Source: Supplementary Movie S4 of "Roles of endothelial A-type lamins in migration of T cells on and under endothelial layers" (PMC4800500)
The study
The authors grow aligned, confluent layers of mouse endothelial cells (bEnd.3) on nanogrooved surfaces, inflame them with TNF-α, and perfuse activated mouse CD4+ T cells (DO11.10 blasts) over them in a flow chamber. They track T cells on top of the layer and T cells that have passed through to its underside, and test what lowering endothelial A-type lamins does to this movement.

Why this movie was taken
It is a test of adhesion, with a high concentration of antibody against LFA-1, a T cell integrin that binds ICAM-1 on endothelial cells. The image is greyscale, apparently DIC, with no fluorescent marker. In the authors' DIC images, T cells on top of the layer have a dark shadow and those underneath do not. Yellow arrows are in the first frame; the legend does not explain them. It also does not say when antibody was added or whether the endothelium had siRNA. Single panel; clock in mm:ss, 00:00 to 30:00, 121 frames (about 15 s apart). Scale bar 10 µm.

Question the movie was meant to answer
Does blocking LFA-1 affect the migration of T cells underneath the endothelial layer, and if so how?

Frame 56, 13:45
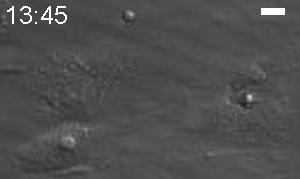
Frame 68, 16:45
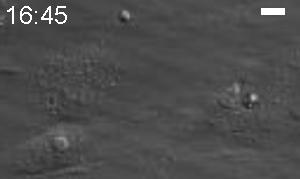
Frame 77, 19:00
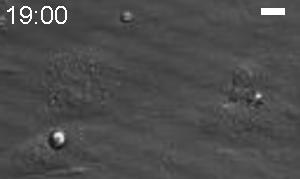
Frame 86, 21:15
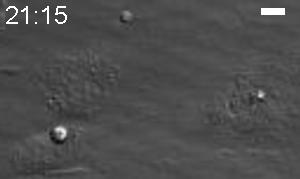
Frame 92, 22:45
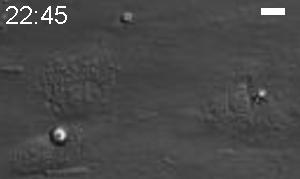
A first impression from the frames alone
Relief beside the rounded T cell disappears as the cell becomes spherical and strongly shadowed. Seen in the frames: at 16:45-17:00 the ring-like T cell is embedded in low granular relief that extends past it toward the elongated T cell. At 18:00 the T cell is a bright disc with only faint relief on that side. By 18:45-19:30 it is a crisp shadowed sphere with little relief left there, while relief persists on its other flank. Inference: besides loss of adhesion, damage or return to the upper surface, the covering endothelium may have retracted past the T cell and uncovered it. Alternatively, a thin spread part of the T cell was pulled into the sphere. In either case a T cell would change its DIC signature without crossing the layer upward. This matters because the shadow is the authors' criterion for level. Caution: the isolated reference body becomes greyer from about 19:00, so a focus change may contribute, although it loses contrast while the T cell gains it.

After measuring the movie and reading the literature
T cell brightens before nearby endothelial relief fades
In one of two marked T cells under an adhesion-blocking antibody, the cell abruptly became a bright, shadowed ball, and the low relief beside it began to fade only 45-60 seconds later, mostly because the cell moved away from it, so visible withdrawal of the relief did not come first.

T cells under inflamed endothelium are flat and lack the dark DIC shadow of cells on top. In this single anti-LFA-1 movie, 1 of 2 arrowed T cells lies in the granular relief of an endothelial cell for 18 minutes and then becomes a crisp, shadowed ball. The first reader proposed that relief beside it disappears as this happens, so the covering endothelium may have slid off. The deciding tests, depth imaging and an endothelial membrane label, cannot be run here.

The T cell's change is real and fast. Its peak contrast nearly doubles between frames 72 and 73 with hardly any change in diameter. Fixed structures do not step, although the reference body dims. The other T cell shows no change of that size.

The relief changes differently. At fixed positions the right-hand ridge fades gradually from early in the movie, and a straight decline fits better than a step. Around the T cell, both upper flanks are unchanged in frames 73-75, begin to fall at frames 76-77, 45-60 seconds after the switch, and have their best step at frames 78 and 81; relief at the lower left rises instead. Most of the final loss is reproduced by keeping the earlier relief frozen and moving only the T cell. The cell moves about 5 um after the switch and so leaves the relief behind.

One result speaks against a purely moving cell: at frames 76-78 the fixed upper-right window drops by about a third, when motion predicts no loss. A local change in the endothelium is therefore likely, but after the switch. A lip too thin to see could still have slipped earlier. Uncovering is disfavoured, not excluded. The timing meets the first reader's own refutation condition narrowly, since loss begins at 18:45-19:00, not within 17:45-18:15.

The best reading is that the T cell changed first, by rounding, bulging or rising at the relief border. Whether it crossed upward, was half way already, or was dying is unknown. In Movie S1 a shadowed ball coexists with a footprint below, so a shadow shows that part of a cell is high, not that the whole cell is above; the paper's Figure 4 already shows this.

The paper uses the movie only to say that cells below were no longer motile. The nearest paper opened, from the same group, describes pseudopods drawn back to the apical surface and mentions reverse transmigration. What remains new is one cell's shadow gain, with no repeat and no antibody timing.

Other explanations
1. Endothelial edge slips off and uncovers the cell, about 15-20%. For: right ridge withdraws slowly from early in the movie; a real local dimming at frames 76-78; a gradually moving edge could expose a cell suddenly; a thin lip may be invisible in DIC. Against: the visible relief on both upper flanks is unchanged in frames 73-75 (11.4 to 11.1; 10.3 to 11.5), while the cell has already brightened.
2. Thin spread part of the T cell pulled into the sphere, about 5% as sole cause. For: would link both changes. Against: the relief belongs to a body about 35 um long (visual estimate) and diameter barely changes.
3. T cell dying or rounding while still within or below the layer, about 25% (overlaps the favoured reading). For: small, round, nearly still for 12 min. Against: no visible blebs or lysis.
4. Focus change, about 3% as sole cause. For: reference body dims. Against: other structures do not step.
5. Cell was already part way through a junction, about 20% (overlaps). Not testable in DIC.

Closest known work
Nearest opened: PMC5810271 (passages). Same laboratory, T cells under endothelium, DIC plus IRM, same shadow criterion; flattened cells below; 11 of 40 transmigrating cells drew pseudopods back to the apical surface; names reverse TEM as a possible outcome of long subendothelial crawling; cites the source paper for anti-LFA-1 stopping crawling. Differs: glass, no antibody in that observation, pseudopods during entry, not a cell already below. Left as new: one T cell gaining the shadow after 18 min in an anti-LFA-1 movie.
PMC8437435 (passages opened): neutrophils cross beneath endothelial junctional protrusions; the passages read do not describe uncovering.
PMC8167051 (passages opened): leukocytes avoid focal adhesions below endothelium; no LFA-1 passage returned.
PMC4504024 (not opened, abstract opening): neutrophil abluminal-to-luminal migration in vivo after JAM-C loss.
PMC5431648 (not opened, abstract opening): T cells cross blood endothelium similarly in both directions.
In 8 searches no paper was found on an endothelial edge uncovering a T cell and changing its DIC shadow; the search covers only titles and abstracts of open papers.

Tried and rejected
Flank standard deviation was uninformative (codec blocks), so mean brightness and averaged frames were used. Phase-correlation registration gave implausible shifts up to 18 px, so fixed structures were the controls. Thresholded edge position depended on threshold. S1 patch peaks were clipped, so S1 is used by appearance only. The fixed upper-left window is unusable after about frame 76 because the T cell's own shadow enters it (inference from the track and; a check values 0.6 then 8.4). Positive control: the same step test finds the T cell's jump and the cell-centred losses. Using the raw rather than smoothed track leaves the step frames at 76, 78 and 81. Bootstrap intervals in a check treat frames as independent and are too narrow. An earlier statement that flank loss lags by 75-120 s is narrowed: that is the best step; onset is 45-60 s.

